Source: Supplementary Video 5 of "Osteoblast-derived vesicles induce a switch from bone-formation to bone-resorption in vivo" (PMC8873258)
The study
The authors image living mouse bone and cultured mouse osteoblasts, and test what extracellular vesicles from mature osteoblasts, which they call small osteoblast vesicles (SOVs, diameter 1 µm or less), do in bone remodelling.

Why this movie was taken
It belongs to the in vitro tests of how osteoblasts and SOVs interact. Primary osteoblasts, grown for 10–14 days from bone marrow of Col2.3-ECFP reporter mice, were given SOVs collected from primary osteoblast cultures and stained with the red membrane dye PKH26. Cyan is ECFP, expressed in mature osteoblasts; red is PKH-labelled SOVs. Single panel, confocal time-lapse. The printed clock runs from 0 to 30 min; the interval between frames is not stated. Playback 600×. Scale bar 10 µm. Video 4 has the same description; this file is matched to Video 5 by its caption and file order.

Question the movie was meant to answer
How do the labelled vesicles behave around the cyan osteoblasts over time, and does their position relative to the cells change?

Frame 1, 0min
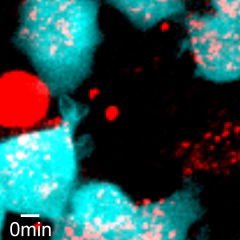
Mature osteoblasts, which lay down bone matrix, also shed small membrane vesicles (SOVs) that can carry proteins and RNA to other cells. In other systems, recipient cells bind such vesicles at the plasma membrane and may take them in by endocytosis or macropinocytosis, passing them to endosomes and lysosomes. Here, ECFP driven by the Col2.3 promoter fills the mature osteoblasts, while PKH26 marks membranes of the added SOVs, so the experiment can ask whether vesicles stay outside, attach, enter or move within the cells.

At time zero the osteoblasts already carry much PKH label: puncta overlap nearly every ECFP-positive cell body, clustering in places, and others line cell margins facing the open space. Vesicle contact therefore began before the recording, although one optical view cannot separate internalised vesicles from those lying on the surface. Faint ECFP-containing sheets extend from some cells, probably lamellipodia or ruffles that could touch nearby particles. A field of puncta without ECFP probably marks a cell in which the reporter is off, so association may not be limited to mature osteoblasts. The isolated bodies several micrometres wide, and the roughly 30 µm one between two osteoblasts, far exceed single SOVs; they may be vesicle or dye aggregates, or stained cells or debris.

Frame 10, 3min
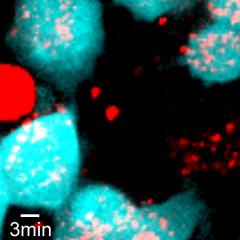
Within three minutes the osteoblasts remodel their edges and rearrange the label they carry. The brightest osteoblast loses the ruffles on its open side and its upper margin bulges several micrometres into the gap between cells, so those sheets were short-lived, as actin-driven ruffles are. Beside it, the large PKH-positive body shifts about 8 µm away from the gap, and a thin ECFP-positive sheet now lies next to it; the osteoblasts may be pushing or pulling it. Two particles in open space hardly move, which argues against stage drift. The particle beneath the uppermost osteoblast shifts with that cell's retreating edge, suggesting it is tethered there.

In the brightest osteoblast, puncta now surround a label-poor centre, perhaps the nucleus, which would fit vesicles inside the cytoplasm. Puncta also regroup within the ECFP-negative territory, supporting a living cell there. Individual puncta cannot be matched across this step, so no uptake event is shown.

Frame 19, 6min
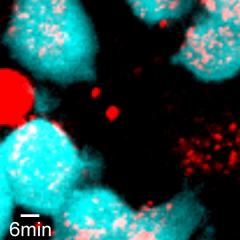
The brightest osteoblast now reverses direction: the margin that had bulged into the gap withdraws about 10 µm and rounds off, and the faint ECFP-positive bridge toward its upper neighbour disappears, as if an adhesion there had released. PKH label stays along the retracted edge as a nearly continuous rim, so this material probably sticks to the membrane and gathers as the edge pulls back. The large PKH-positive body moves about 2.5 µm toward this cell and closes most of the gap.

The same cell extends a new thin sheet about 10 µm into open space, probably actin-driven, and it overlaps a faint punctum that was outside the cell before and has hardly moved. On the right-hand osteoblast, PKH puncta that sat outside the edge now overlap ECFP, beside a short new protrusion. Cells reaching over particles would explain both, but overlap is not proof of uptake. The two open-space particles remain fixed, probably stuck to the substrate, so here cell movement, more than particle drift, changes contact.

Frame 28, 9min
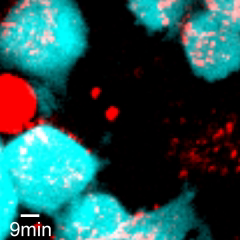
The brightest osteoblast now moves its body into the space its thin sheet had covered: its open-side margin advances about 8 µm while its upper margin settles back. This fits an actin-driven protrusion that the cell body then fills. A faint ECFP patch remains isolated ahead of this margin, perhaps part of a sheet whose base is out of focus. The PKH rim that looked nearly continuous breaks into separate puncta along the stretched margin, supporting membrane-bound label that bunches during retraction and spreads during extension. The large PKH-positive body shifts 3–4 µm in step with this margin, probably because it adheres to the cell.

The uppermost osteoblast advances its lower edge about 5 µm past the particle tethered there; the likely same punctum now overlaps ECFP after moving only about 1 µm. Engulfment or the cell sliding over it would both fit. The upper-left osteoblast withdraws its outer corner, and the thin sheet beside the large body now joins this cell, so it probably belongs to it. The ECFP-negative puncta spread outward, as in a spreading cell, while the two open-space particles stay fixed.

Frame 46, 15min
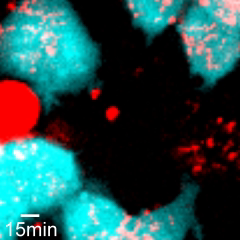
The brightest osteoblast reverses again. After losing its upper peak, it withdraws its open-side margin by 10–12 µm, passing through a stage with one pointed spike, probably a retraction fibre still attached to the substrate. The large PKH-positive body follows the cell about 4 µm and stays pressed against it, which supports adhesion.

The rim puncta do not gather this time: most disappear from the open-side edge, weakening the earlier idea that label simply bunches during retraction. Instead, a fuzzy PKH fringe gathers on the cell's upper margin at 12 min, and at 15 min a dim, diffuse PKH patch lacking ECFP lies just outside the withdrawn margin, partly where the cell body had been. It could be membrane left behind, a thin ruffle or bleb with little cytoplasm, or a dimly labelled, reporter-negative cell that the retreat uncovers.

Meanwhile, the upper-left osteoblast pushes its corner toward the smaller open-space particle, closing a gap of about 17 µm to about 2 µm, and a still fainter fringe touches it. That particle has scarcely moved, so the cell makes this contact; uptake is not shown. The ECFP-negative puncta appear as fewer, brighter clusters in this frame, perhaps through endosome transport, cell contraction or a small focus change.

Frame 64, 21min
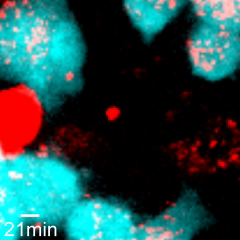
The upper-left osteoblast appears to capture the smaller open-space particle it had reached, the clearest change in vesicle position so far. At 18 min the particle still lies outside the visible edge but has shifted about 1.6 µm toward the cell, a possible tug only slightly larger than its earlier jitter. By 21 min its spot is empty and a PKH punctum of similar width (4.5 against about 5 µm) overlaps ECFP about 17 µm away, roughly 6 µm inside the margin. It travelled farther than the edge retracted, while the neighbouring particle stayed fixed, so drift cannot explain it. If both are the same body, a process too thin to see probably bound it, and contraction or retrograde flow pulled it over the cell. The step averages at least 5.5 µm/min, partly accounted for by edge retraction; actin retrograde flow carries surface-bound particles at 1–5 µm/min in other cells [PMC2518865]. Surface transport or engulfment would both fit. At this width it is probably an aggregate, not a single vesicle.

The brightest osteoblast withdraws its upper margin about 8 µm further, and the large body moves with it. The diffuse PKH patch instead spreads outward and persists, which weakens the idea of membrane left behind and favours a thin protrusion or another reporter-negative cell. The right-hand osteoblast rounds up, its puncta gathering near one margin.

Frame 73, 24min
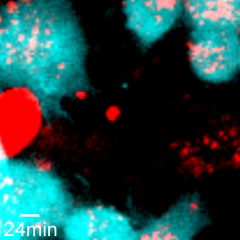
The upper-left osteoblast sends out fine ECFP-positive processes from its lower corner, and its hold on the captured particle now looks uncertain. A PKH body 4.7 µm wide sits at the tip of its other, open-side corner, where only faint ECFP reaches its rim, about 6 µm from the particle's old resting place. Deeper over the cell, about 7 µm from the 21-min position, lies a punctum only 3.5 µm wide with a smaller one beside it. By size the outer body better matches the particle, so it may have been carried about 12 µm back outward on a moving cell surface; alternatively it moved inward, perhaps losing material, and a second body arrived. An outward return would argue for surface attachment, not secure uptake. The neighbouring open-space particle remains fixed.

The brightest osteoblast withdraws its open-side margin about 7 µm, leaving a faint curved strand, perhaps a ruffle edge or retraction fibre. The large body tapers toward this cell, suggesting a soft, adherent cell or aggregate under tension. The main diffuse PKH patch shifts about 10 µm toward that body while a fainter second patch shows about 24 µm farther out, favouring a mobile protrusion or thin cell over deposited membrane.

A tiny ECFP-positive spot without PKH appears in open space, possibly a process tip or shed fragment.

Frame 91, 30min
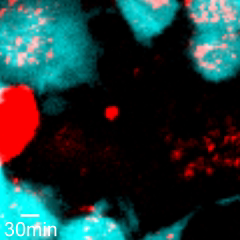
The osteoblasts keep label with them as they retract. The brightest osteoblast pulls its upper margin back a further 11 µm or so, and PKH puncta stay at the receding edge, which supports adhesion there. The large body, drawn out to about 40 µm, still meets this cell through a tapered tip, as expected if their adhesion carries tension.

The particle at the upper-left osteoblast's corner is gone by 27 min, when a broad punctum, 5.6 µm wide, overlaps ECFP about 20 µm away beside a bright ECFP arc, perhaps a folded ruffle. Inward transport would fit, but so would detachment plus movement of the earlier inner punctum. By 30 min this cell's puncta cluster more centrally and the broad one cannot be picked out; its lower processes are reduced to a faint, rounded, nearly separate ECFP sheet. In the upper-right osteoblast puncta arc around a label-poor area, perhaps the nucleus. Central clusters and arcs suggest endosomes without proving uptake.

Elsewhere, one osteoblast extends a short protrusion with a PKH streak beside it, and its neighbour's broad lobe shrinks to a tail. The diffuse patch moves back about 9 µm, to within 2 µm of its 21-min place, so it wavers about one spot, more like a thin reporter-negative cell than deposited membrane. The remaining open-space particle stays fixed: vesicle position changes mainly where cells are in contact.

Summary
Mature osteoblasts, marked by Col2.3-driven ECFP, constantly extend and withdraw their edges, and this motion brings them into contact with PKH-labelled SOV material. At 0 min most already carried puncta, so association began before recording. The brightest osteoblast bulged into the gap by 3 min, then its upper margin retreated by more than 30 µm to 30 min, keeping label at its edge for much of the way, while its open side advanced briefly at 9 min. This probably reflects actin protrusion overtaken by actomyosin contraction. The uppermost osteoblast advanced over a tethered particle by 9 min, and a similar punctum stayed with that cell through at least 18 min. The upper-left osteoblast crossed about 14 µm to reach a stationary particle at 15 min. By 21 min that spot was empty and a similar punctum overlapped ECFP, suggesting capture, although a body of the same width stood at the cell's corner again at 24 min. A larger particle nearby stayed fixed throughout. Puncta within cell outlines regrouped; endosomal transport would fit, but surface movement remains possible.

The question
The movie answers this partly. Label position relative to osteoblasts does change: puncta rearrange over or within cells, and moving edges gain and lose contact with outside particles. The best evidence here is the tethered particle overlapped from 9 min and the smaller open-space particle, touched at 15 min and probably picked up by 21 min. The large particle, fixed to within 0.5 µm from 0 to 30 min, argues that drift does not explain this. The companion movie of the same experiment (Video 4) shows a clearer case: a similar body jumps about 16 µm onto an osteoblast between 9 and 12 min and still overlaps it at 30 min. The authors' captions read both as uptake, but overlap in one optical view cannot separate internal from surface label, and 3 min between images leaves identities uncertain. Most tracked bodies also exceed 1 µm, and PKH26 can form dye particles that cells take up and that look like labelled vesicles [PMC12087298], so single-SOV behaviour is unresolved. No osteoblast is seen releasing a labelled vesicle.

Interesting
First, puncta without ECFP stay together in one territory yet regroup from 0 to 30 min. They probably lie on or in a reporter-negative cell, such as an immature osteoblast or marrow macrophage, so SOV association may not be restricted to mature osteoblasts. The dim patch uncovered from 15 min may be another such cell. Confidence is moderate; a membrane or nuclear stain plus lineage markers would test it.

Second, the smaller open-space particle leaves its spot after contact while its larger neighbour, which no cell visibly reaches, stays put. Contact-dependent pulling could collect substrate-bound SOVs. In macrophages, filopodia alone do not lift adherent bacteria; a lamellipodium must push beneath them first [PMC3791455], and the sheet-like contact here could work similarly. Confidence is moderate for pickup, low for engulfment, because a same-sized body at the edge at 24 min could mean it stayed on the surface. Faster z-stacks, surface quenching and actin or myosin inhibitors would help.

Third, the roughly 30 µm PKH-filled body moves beside osteoblasts and is drawn from rounded to tapered, about 40 µm long, as its neighbour retreats. It could be a soft, dye-loaded cell, perhaps dying, or an aggregate. Confidence is high for deformation, low for identity; nuclear and viability stains and a vesicle-free PKH control would distinguish these.

